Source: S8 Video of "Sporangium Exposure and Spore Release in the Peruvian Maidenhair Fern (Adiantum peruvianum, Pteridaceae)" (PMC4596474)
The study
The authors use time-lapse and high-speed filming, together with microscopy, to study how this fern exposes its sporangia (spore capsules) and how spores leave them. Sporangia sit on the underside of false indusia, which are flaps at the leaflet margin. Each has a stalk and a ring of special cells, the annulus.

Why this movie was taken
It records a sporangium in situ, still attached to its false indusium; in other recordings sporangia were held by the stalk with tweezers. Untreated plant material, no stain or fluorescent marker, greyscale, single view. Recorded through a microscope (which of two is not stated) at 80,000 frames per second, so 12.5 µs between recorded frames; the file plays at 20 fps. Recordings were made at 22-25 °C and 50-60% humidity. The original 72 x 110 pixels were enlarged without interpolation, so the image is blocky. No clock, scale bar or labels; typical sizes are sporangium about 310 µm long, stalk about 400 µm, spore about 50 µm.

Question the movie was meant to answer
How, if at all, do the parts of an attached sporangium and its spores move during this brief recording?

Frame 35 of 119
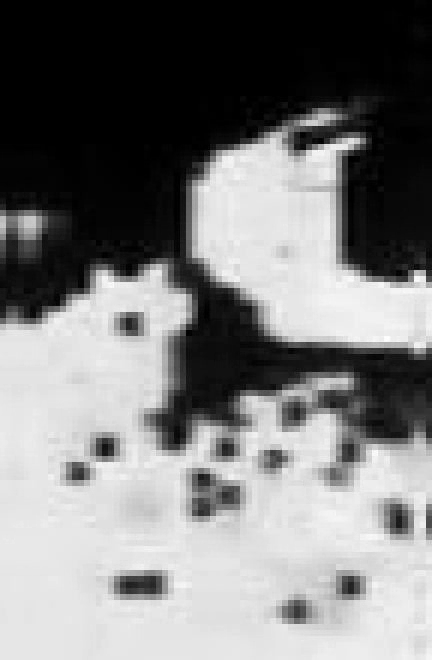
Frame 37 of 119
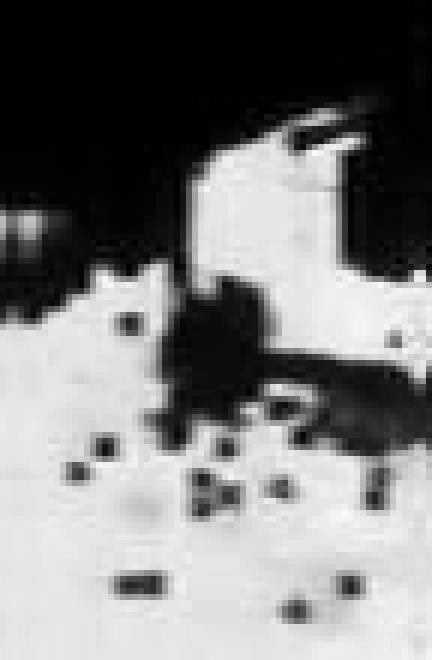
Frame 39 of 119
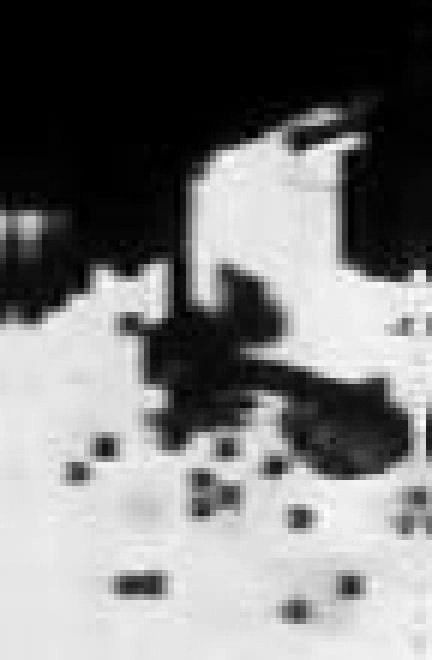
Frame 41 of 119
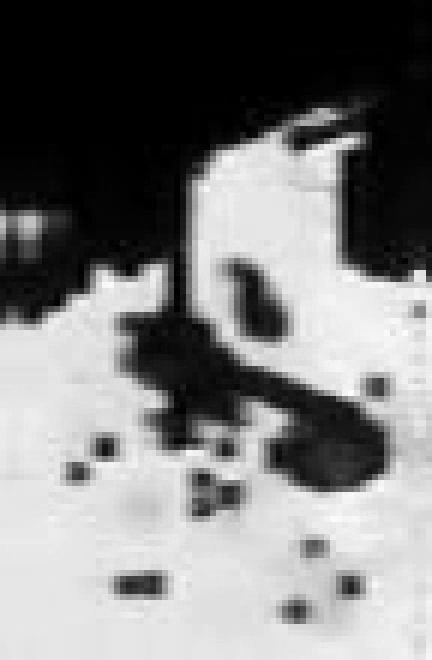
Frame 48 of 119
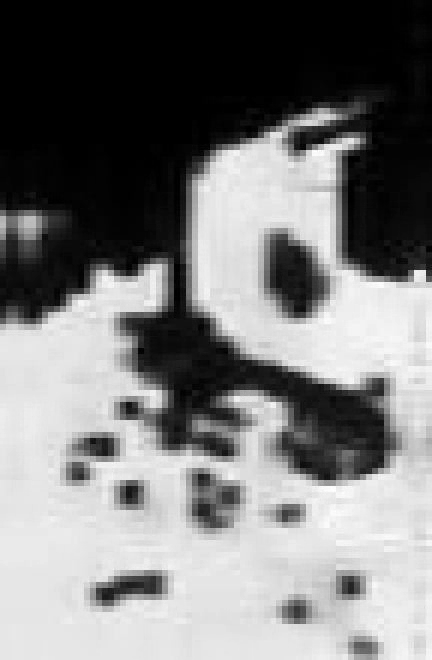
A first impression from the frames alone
A large tumbling body leaves from the back of the capsule, opposite to the main spore jet. Seen: a bulge grows beside the stalk (frames 35-37) and separates (39-41). It drifts at a little under 1 m/s toward the indusium, changes from a narrow bar (41-44) to a broad diamond (48-50), then disappears behind or in front of the indusial silhouette. Inference: the strong width change fits a plate or irregular clump turning, such as a torn lateral wall piece or a spore clump left behind as the near lobe is pulled back. Loss of a wall piece, or backward loss of a clump that lands on the parent leaf, is not in the background. It could also be debris that merely rested on the capsule.

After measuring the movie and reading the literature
Large lump leaves a firing fern spore capsule
In one of one recorded firings in this movie, a dark lump about ten spores in outline comes off the stalk side of a fern spore capsule and drifts at about 1 metre per second until it is lost against the dark leaf flap, a single in-flight example of the clumps and capsule fragments the authors already say are thrown off.

What fails first: I cannot show when the lump let go, what it is, or where it landed. My first reading, release as the basal cup reverses, was tested and not upheld. A body moving at constant speed since firing would have been 86-100% hidden by the dark lobe in frames 26-36, so its appearance may be unmasking.

What is seen, once in one firing: when the annulus snaps, the near cup is kicked right by 11 pixels in frames 26-32 and then retreats. No separate body is visible beside the stalk through frame 33; a shoulder grows from 34 and a dark body is free from 40. It covers 72-103 native pixels against 9-12 for a typical spore, and moves at 1.0-1.2 pixels per frame, about 0.9-1.3 m/s on my estimated scale. Its width rises from about 7 to 10 pixels, a partial turn. Its path is sideways and up, not strictly opposite to the jet. It vanishes against the black indusium by frame 59-60.

Origin is inferred. The track traces back into the basal lobe at frame 26, the onset of firing, and nothing moves before that. That favours this capsule over a passer-by. Against it, the lobe outline hardly shrinks (263 to 257 pixels) and the body is slower than the lobe's outward swing. The authors' own account, that recoil shakes out the basal cup, would cover the event.

Identity is open. A torn wall plate is possible, but the body never thins to an edge, and neither drag nor darkness separates plate from spore clump.

In other movies, 1 of 5 shows comparable shedding: in S10 a curled body leaves the stalk side and tumbles with about twofold outline changes. The S10 stalk was about twice its later width beforehand, so that material already lay along it. It flew down; the upward path repeats in 0 of 5. I saw no such body in viewed frames of S6, S7, S9 or S11.

The source paper already reports ejected clumps and fragments, shows them landed in Fig 8, and includes the S10 body unlabelled in Fig 7D. It does not mention the S8 body in the passages read. I opened Figs 1, 2, 4, 7 and 8; PMC4759797 was unavailable. What is left as new is one measured flight of a known kind of object, of modest interest.

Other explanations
(1) Torn lateral wall plate (reader's example): S10 shows a hooked, curled body whose outline swings between about 240 and 560 px roughly every 4 frames, as a curved sheet would, so such pieces seem to fly. In S8 the body never narrows below about 7 px, its interior is dark (median 25 against 32 for the emptied apical cup; weak, both near black), and only a partial turn is seen. About 35%, not excluded. (2) Debris or old material resting on the capsule: in S10 the stalk is 11-13 px wide over rows 60-76 before firing and 5-9 px in clean later frames (13 onward), so extra material lay along it. In S8 stalk darkness is unchanged (about 3.7 before and at frames 43-45), which argues against the stalk but not against material hidden behind the lobe. About 15%. (3) Object from a neighbouring sporangium: a steady passer-by should have been visible before firing and was not, and the track traces back into this lobe; but one view cannot exclude depth offset or a neighbour struck during firing. About 8%. A whole neighbouring sporangium (310 um, 22-28 px) is too large. (4) Ordinary capsule part at another depth: rejected, it detaches and leaves. (5) Imaging artefact: rejected.

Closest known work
Nearest opened: PMC4596474 (the source): same species and same class of event (clumps, fragments, shaking out of the basal cup). Left as new: one in-flight track of such a body in S8, with size, speed and upward direction. PMC9039801 (opened by keyword, review of high-speed video): cites the fern catapult studies; returned passages do not describe fragment or clump loss. PMC12407044 (opened by keyword, fern dispersal review): a whole sporangium caught at altitude; no release mechanism in the passages returned. PMC4759797 (Llorens et al. 2016, fern cavitation catapult): tried, not available, so not tested. Noblin 2012 and Schneller (cited near the fragment remark) not read.

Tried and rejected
Release at the recoil reversal as a shown fact: withdrawn after the hidden-body test. Drag test of light plate against dense clump: curvature -0.014 +/- 0.016 and 0.005 +/- 0.011 px/frame^2, uninformative. Interior darkness as wall-versus-clump test: difference too small near black. Lobe area before/after: no usable loss. Search for a faint earlier object in the window failed because it picked up the lobe or body. Largest-component scan of the other movies merged bodies with capsules, so absence rests on viewed frames. Cannot be run here: a second view, higher magnification, recovery of the landed body.

